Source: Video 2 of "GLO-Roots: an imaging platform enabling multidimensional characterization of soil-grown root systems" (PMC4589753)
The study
The authors grow plants in rhizotrons, thin sheets of peat-based soil (2 mm) held upright between clear plastic plates and shielded from light. They image the roots through luciferase reporters after watering with luciferin, and develop software to measure root architecture, gene expression and soil moisture.

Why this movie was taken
It is part of the tests of how root systems respond to simulated drought. Arabidopsis Col-0 plants express ProUBQ10:LUC2o, a constitutive luciferase that marks the roots (white), shown over an image of the soil. Left: water deficit, started 11 days after sowing (DAS); right: control. All plants were sown under control conditions. In the paper's water-deficit trials, standing water was removed from the container and plants were usually moved to 29°C; the temperature for this movie is not stated. The soil's optical properties change as it dries, so its brightness can be used to estimate moisture. One image per day, 16 to 24 DAS (printed top left), 9 frames. Gravity points down. No scale bar.

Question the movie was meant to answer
How do the extent and direction of root growth over time compare between water-deficient and control soil, and how do they relate to soil moisture?

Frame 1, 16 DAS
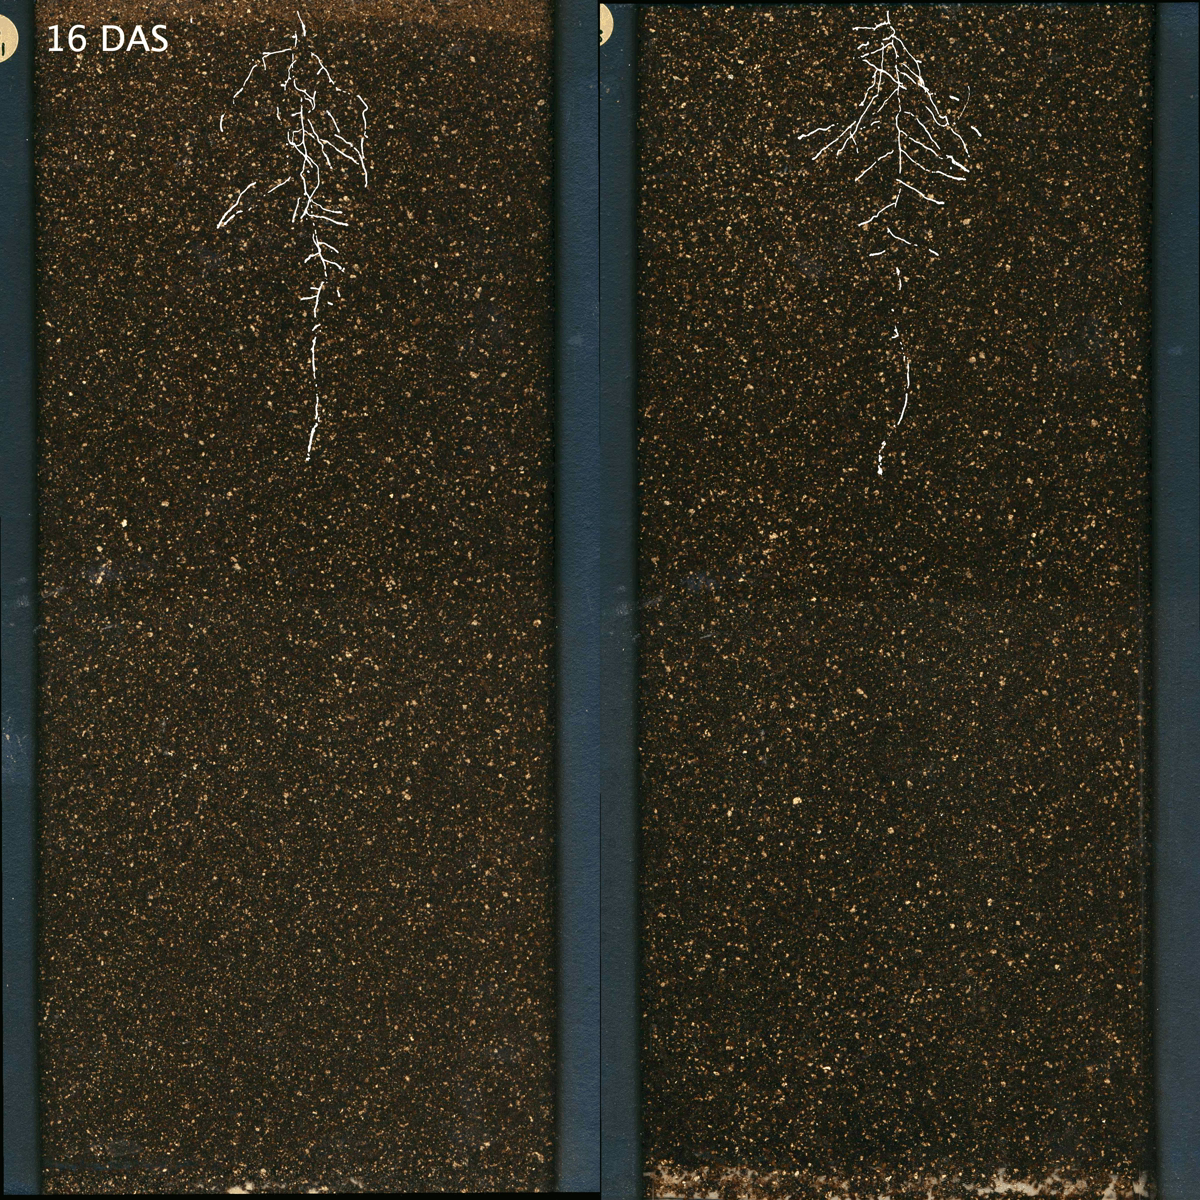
Each Arabidopsis plant builds its root system from one primary root, whose tip meristem adds cells and follows gravity downward, and from lateral roots that arise behind it and leave at an angle. Laterals normally hold that angle through a balance between gravity response and an opposing, auxin-dependent growth component. Shallow angles explore topsoil, while steep ones reach deeper water. The experiment asks whether drying soil shifts this balance, and at what cost to total growth. Constitutive ProUBQ10:LUC2o reports where living root tissue is, not a stress response.

Five days into water deficit, the two plants are still similar in extent. Both primary roots have grown almost straight down to a similar depth, a little over a third of the soil column, with the longest laterals near the top and the youngest, shortest ones lower down. Drying has begun at the surface of the deficit soil, where a paler band is missing from the control. Direction may already differ: several deficit laterals bend steeply downward, whereas control laterals fan out obliquely, though one plant per treatment cannot establish this. The gaps along the primary roots probably reflect soil hiding the light or uneven luciferin, since the tips beyond them still glow.

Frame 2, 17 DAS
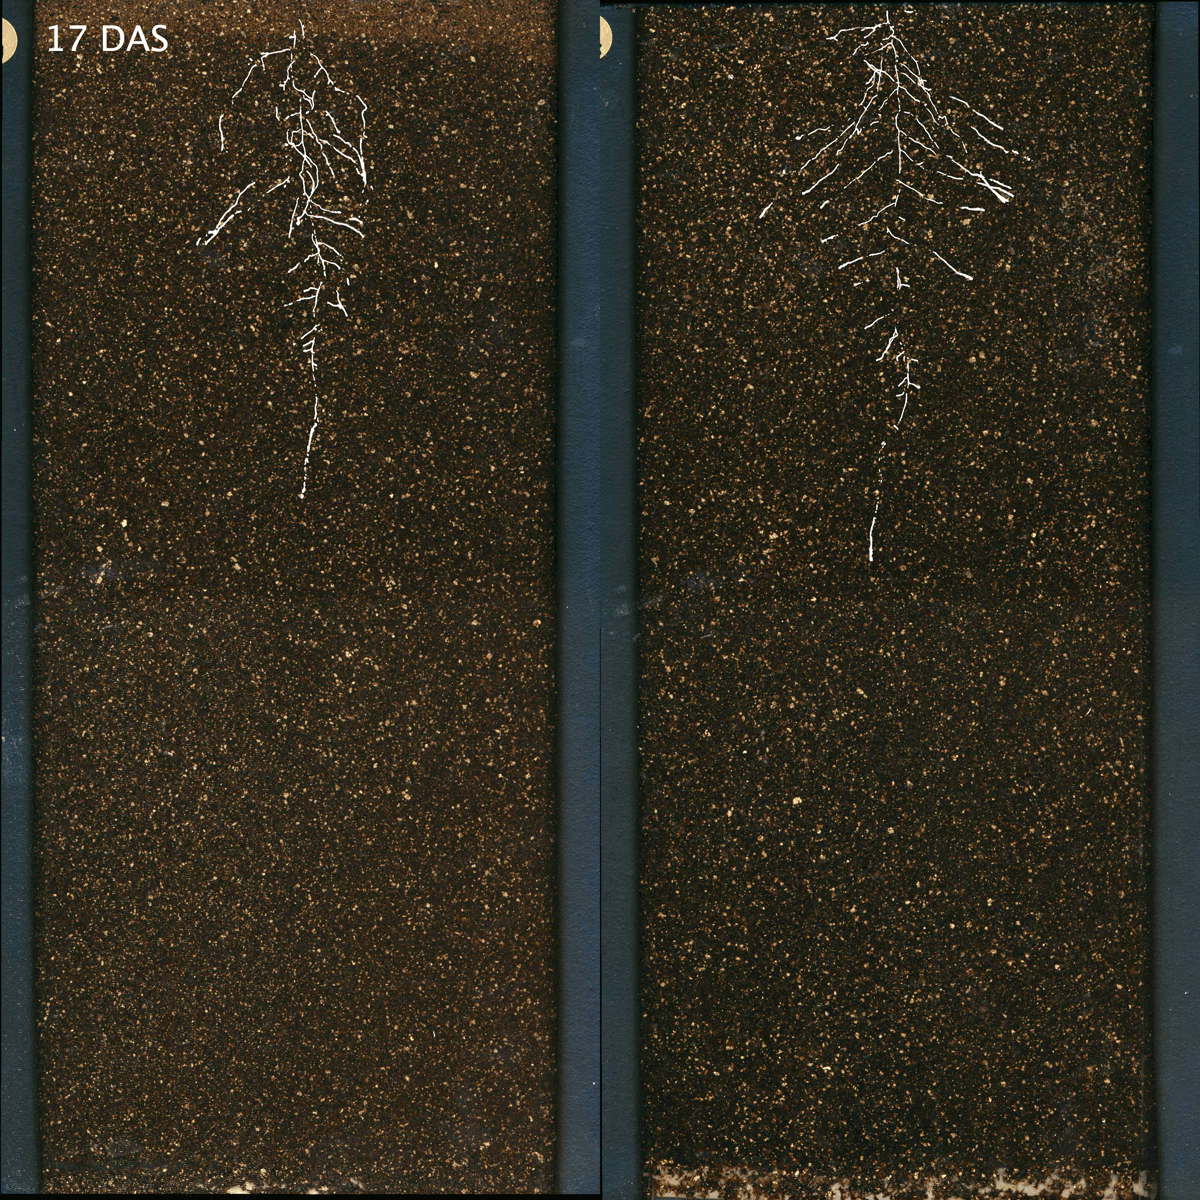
The two root systems now separate in growth rate and in direction. In one day the control primary tip advances more than twice as far as the water-deficient one, and its upper laterals push outward on both sides along their oblique paths, widening the explored soil. Under deficit, most laterals gain little, although an outer one lengthens almost straight down and another continues obliquely. New lateral growth averages roughly 30° from vertical under deficit and over 55° in the control, so the deficit plant is already growing more steeply.

Branching continues in both plants: short laterals become visible farther down each primary root, so deficit has not blocked their emergence or outgrowth.

The pale dry band in the deficit soil deepens but stays shallow, and the primary tip lies far below it, so visibly dry soil at the tip cannot explain the smaller advance. One interval cannot show that this tip has slowed: the control may simply be having a fast day. Lower water potential that brightness does not reveal, or less sugar from a stressed shoot, could contribute. Warmth is a less obvious brake, because in Arabidopsis seedlings moderate warming promotes primary root growth [PMC10233379].

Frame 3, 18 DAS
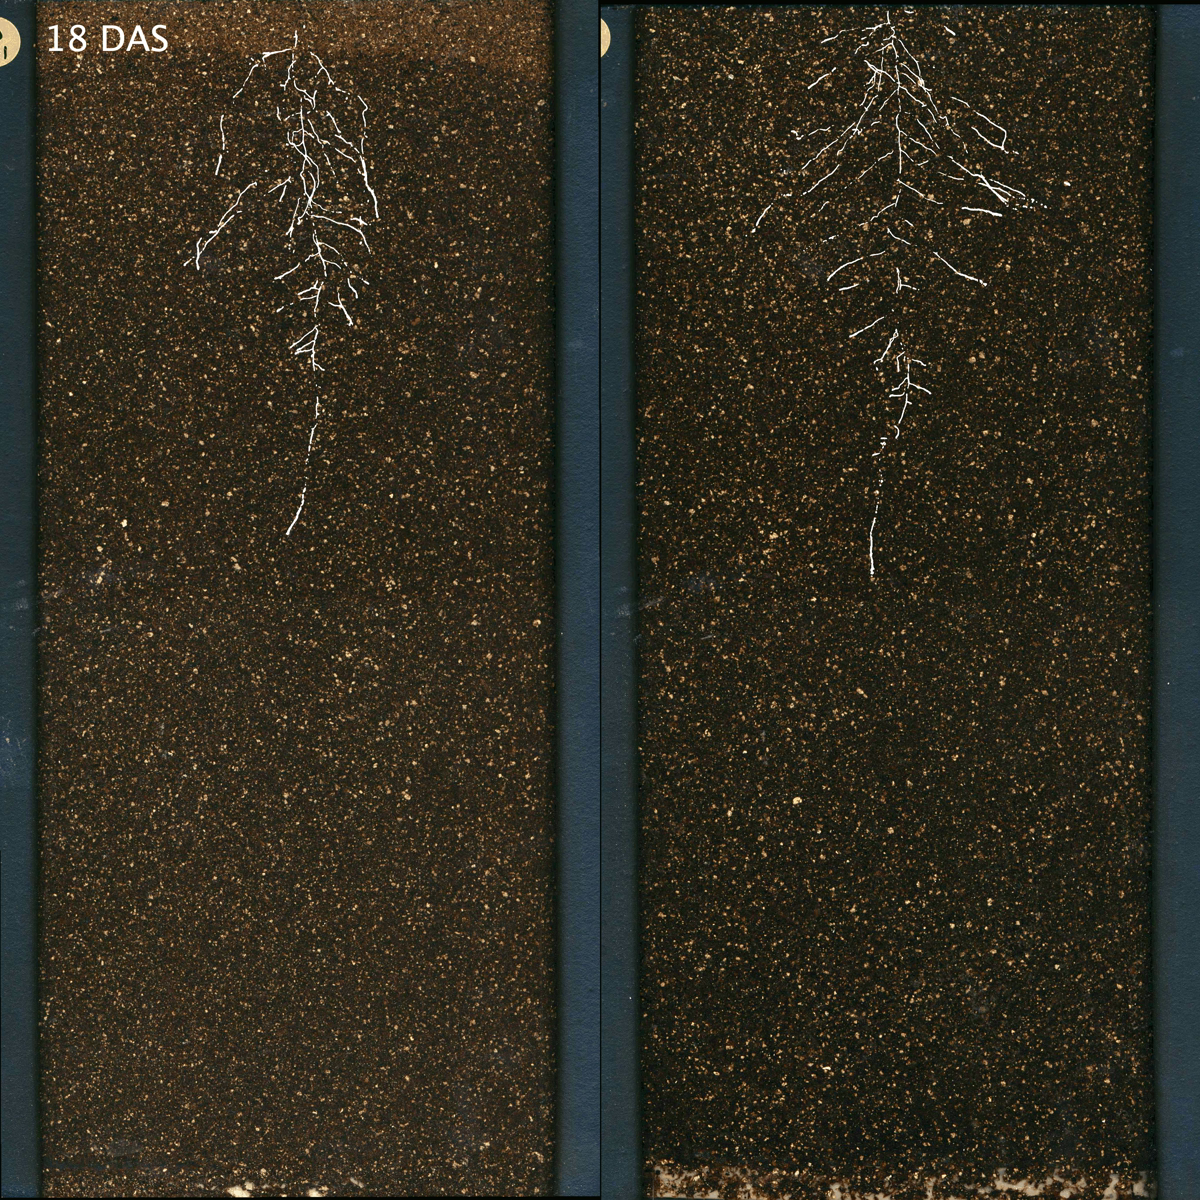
The main change is in the control, whose primary tip abruptly slows to about a fifth of its previous day's advance. The water-deficient tip gains almost exactly what it gained the day before, about 3% of the soil column's depth, and so covers about twice the control's distance. Its meristem and elongation zone are therefore working at a steady rate. The control's drop probably depends on local soil resistance or sugar supply. The new deficit segment veers off vertical, perhaps deflected by a particle.

Direction gives the steadier contrast. Under deficit, outer laterals on both sides of the plant elongate almost straight down, and one lateral in the oblique pair turns sharply downward near its tip. Control laterals mostly continue outward at shallow angles, although one upper lateral also bends down, so steepening is not unique to deficit.

The pale dry band intensifies and deepens, but the steepening tips lie in darker, apparently moister soil below it. They may be responding to a whole-plant water signal or a changed gravity response, which these images cannot separate. Simple strengthening of gravitropism by drought is not assured: in Arabidopsis primary roots, osmotic stress weakens it and favours growth toward moisture [PMC12107133]. Short laterals lower down lengthen in both plants.

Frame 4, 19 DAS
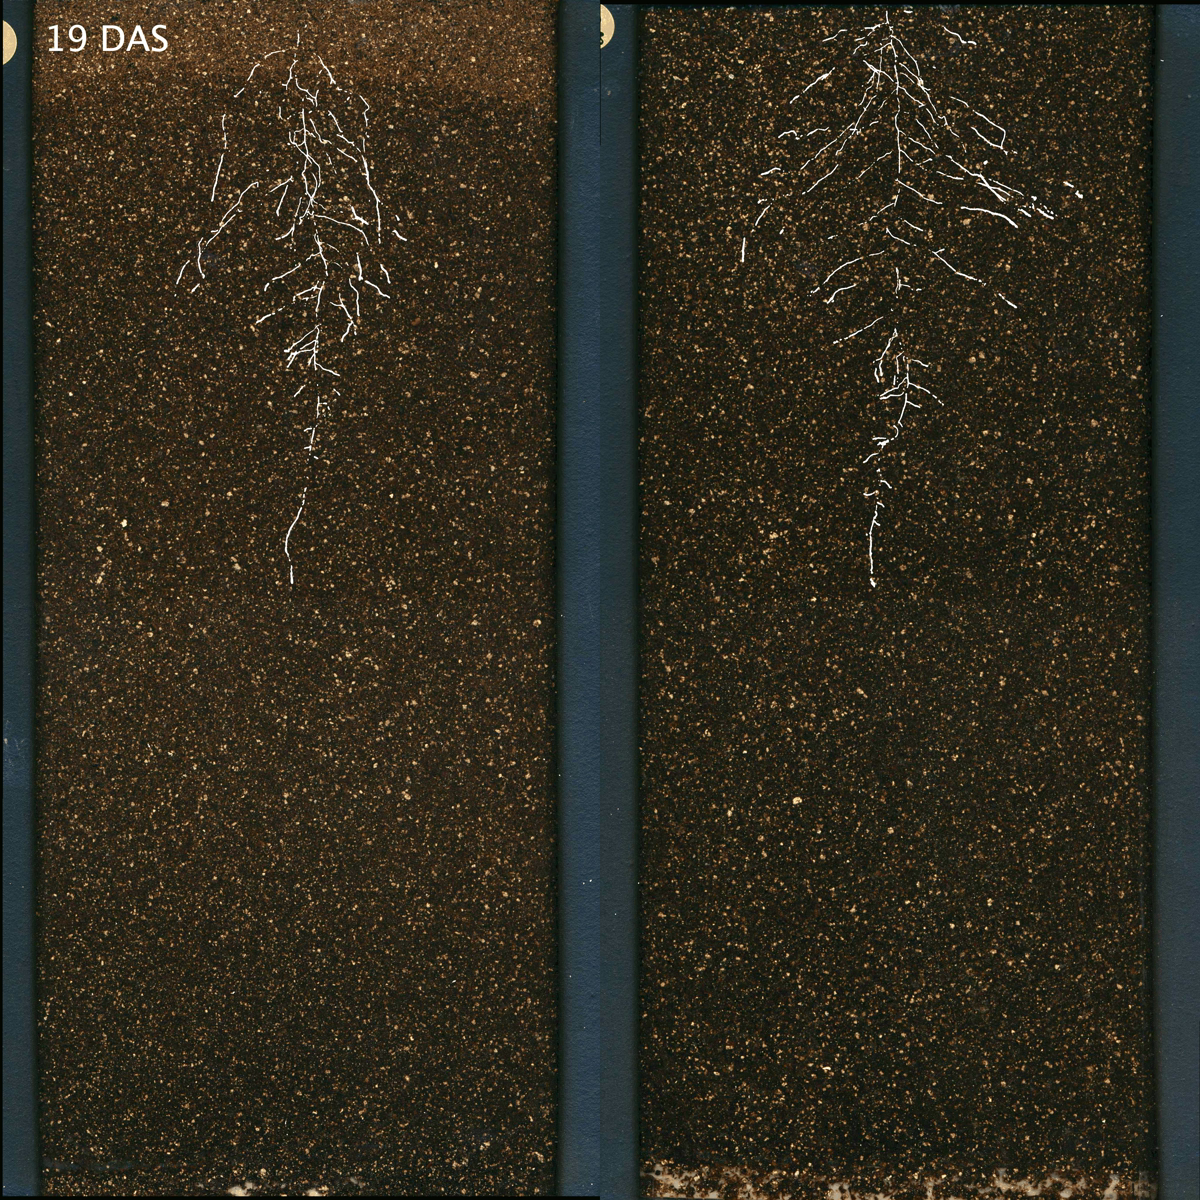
The deficit primary root keeps elongating and turns back to vertical, so gravitropism recovers after the previous day's deflection. Its tip draws level with the control tip, which barely advances. Short laterals now appear close behind that control tip; a slow tip meristem would let the branching zone catch up with it. The cause of the slowdown is unclear, perhaps local obstruction or sugar diverted to laterals, but primary depth clearly does not yet separate the treatments.

Both plants now extend laterals, in different directions. The control's upper laterals reach outward on both sides, and further shallow segments light up near the surface and at the outer edge. One outer lateral turns almost straight down, again showing that steepening occurs without deficit. The deficit plant's laterals extend about as much in total as the control's: outer and middle ones lengthen, mostly steeply, so deficit has not suppressed lateral elongation. New growth there averages about half the control's angle from vertical, and the system stays narrower.

The pale dry band deepens again and now encloses the uppermost roots, while most growing tips remain in darker soil below it. This fits growth away from the drying zone, but does not show that roots sense the moisture boundary.

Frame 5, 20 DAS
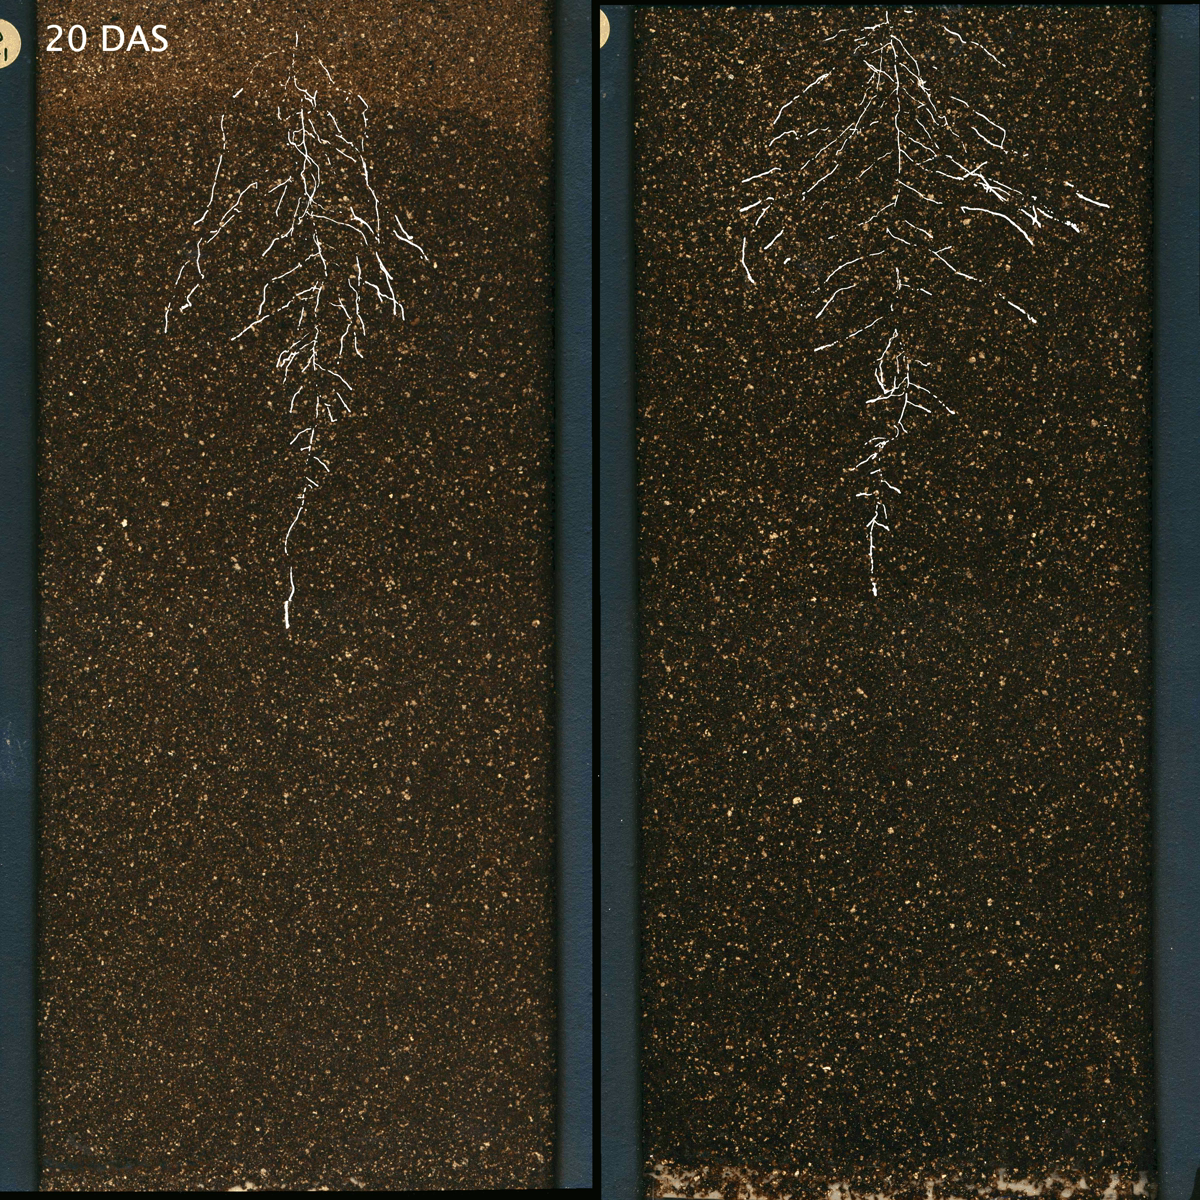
The water-deficient plant keeps growing in depth. Its primary root advances about five times as far as the control's and becomes the deeper of the two, so its tip meristem and elongation zone still have enough water and sugar to work. The difference arises mainly because the control primary is nearly stalled, which is not what control soil imposes: another control plant in this study extends its primary faster than this deficit root through the same days. Deficit does not stop the upper laterals either: several outer ones continue steeply downward, one newly extended lateral runs obliquely outward, and short laterals lengthen behind the primary tip. The control's upper laterals spread outward, though its outermost lateral on one side continues down.

The dry front sinks further, and part of an upper lateral inside it loses its reporter signal. Because luciferase needs oxygen, ATP and luciferin, this could mean failing tissue or just poor luciferin delivery in dry peat.

Below the front, the soil's brightness only fluctuates from day to day, so no progressive drying of the deeper column can be read from it. It has been slightly paler than the control soil from the first day, which could mean somewhat less water or just different packing. The growing tips therefore lie in soil that shows no visible drying trend.

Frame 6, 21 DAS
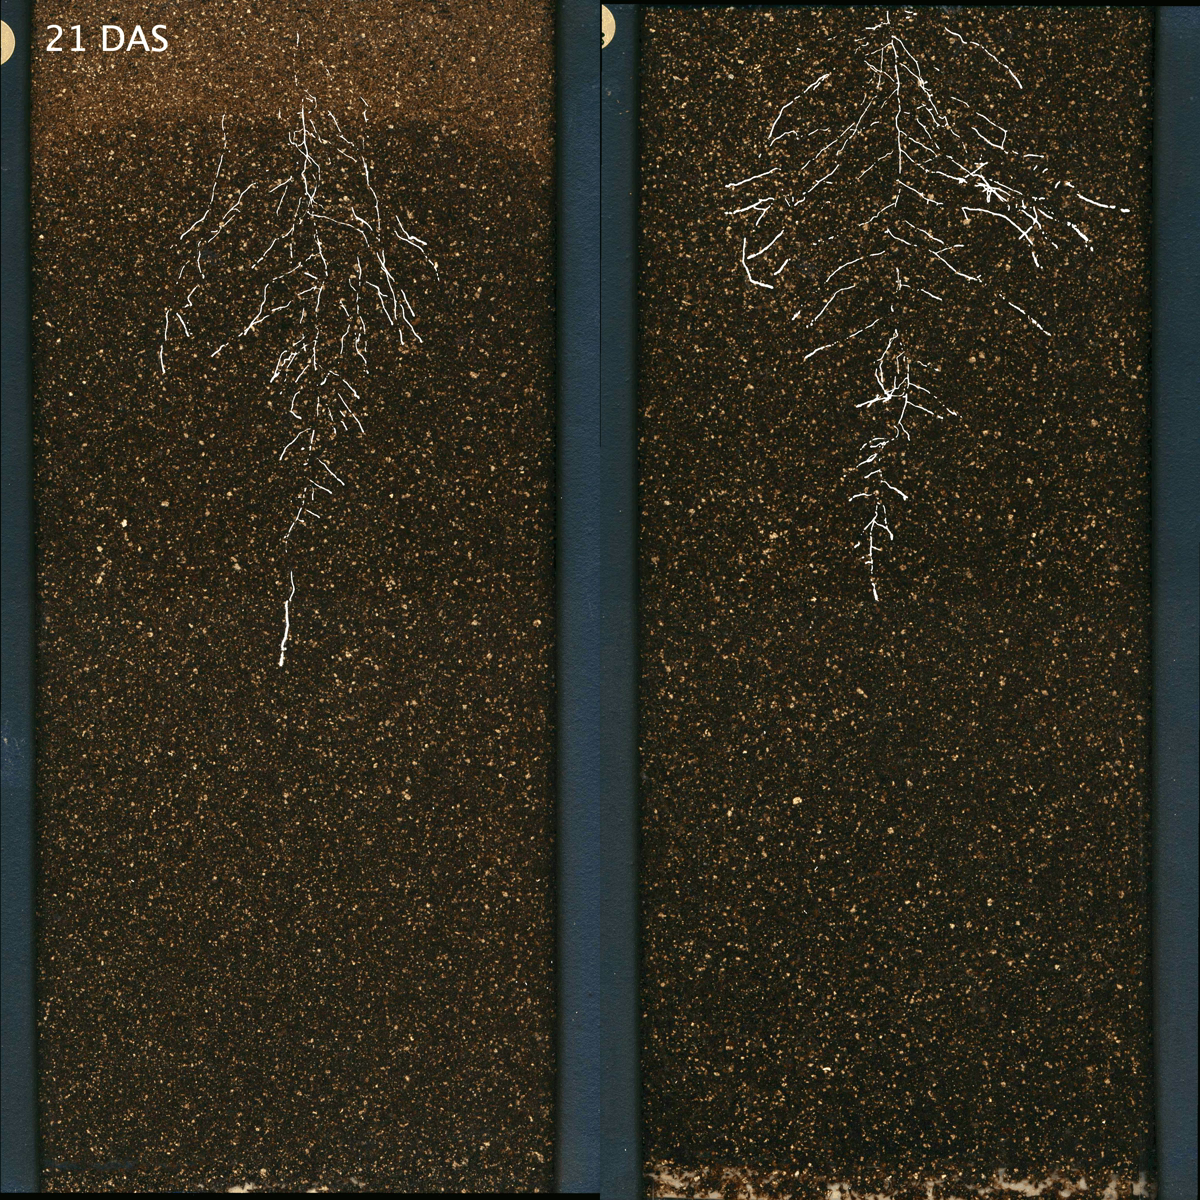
The water-deficient plant keeps sending growth downward: its primary tip advances by far the more, while the control tip has almost stalled for a third day. A new short lateral extends just behind that control tip, so branching continues near a weakly growing apex. Upper control laterals still push outward, although one on the far side bends down. The control's steep outer lateral instead turns nearly horizontal, back toward the plant, probably deflected by an obstacle.

Under deficit, the outermost lateral runs straight down and its counterparts descend steeply, but a middle lateral stays oblique. Short laterals lengthen behind the primary tip.

The dry front sinks again, lowest along the plate edges, and more reporter signal fades inside it. Those segments may be losing metabolic activity, or receiving less luciferin.

Visible drying remains confined to the top, leaving the tips in apparently moister soil.

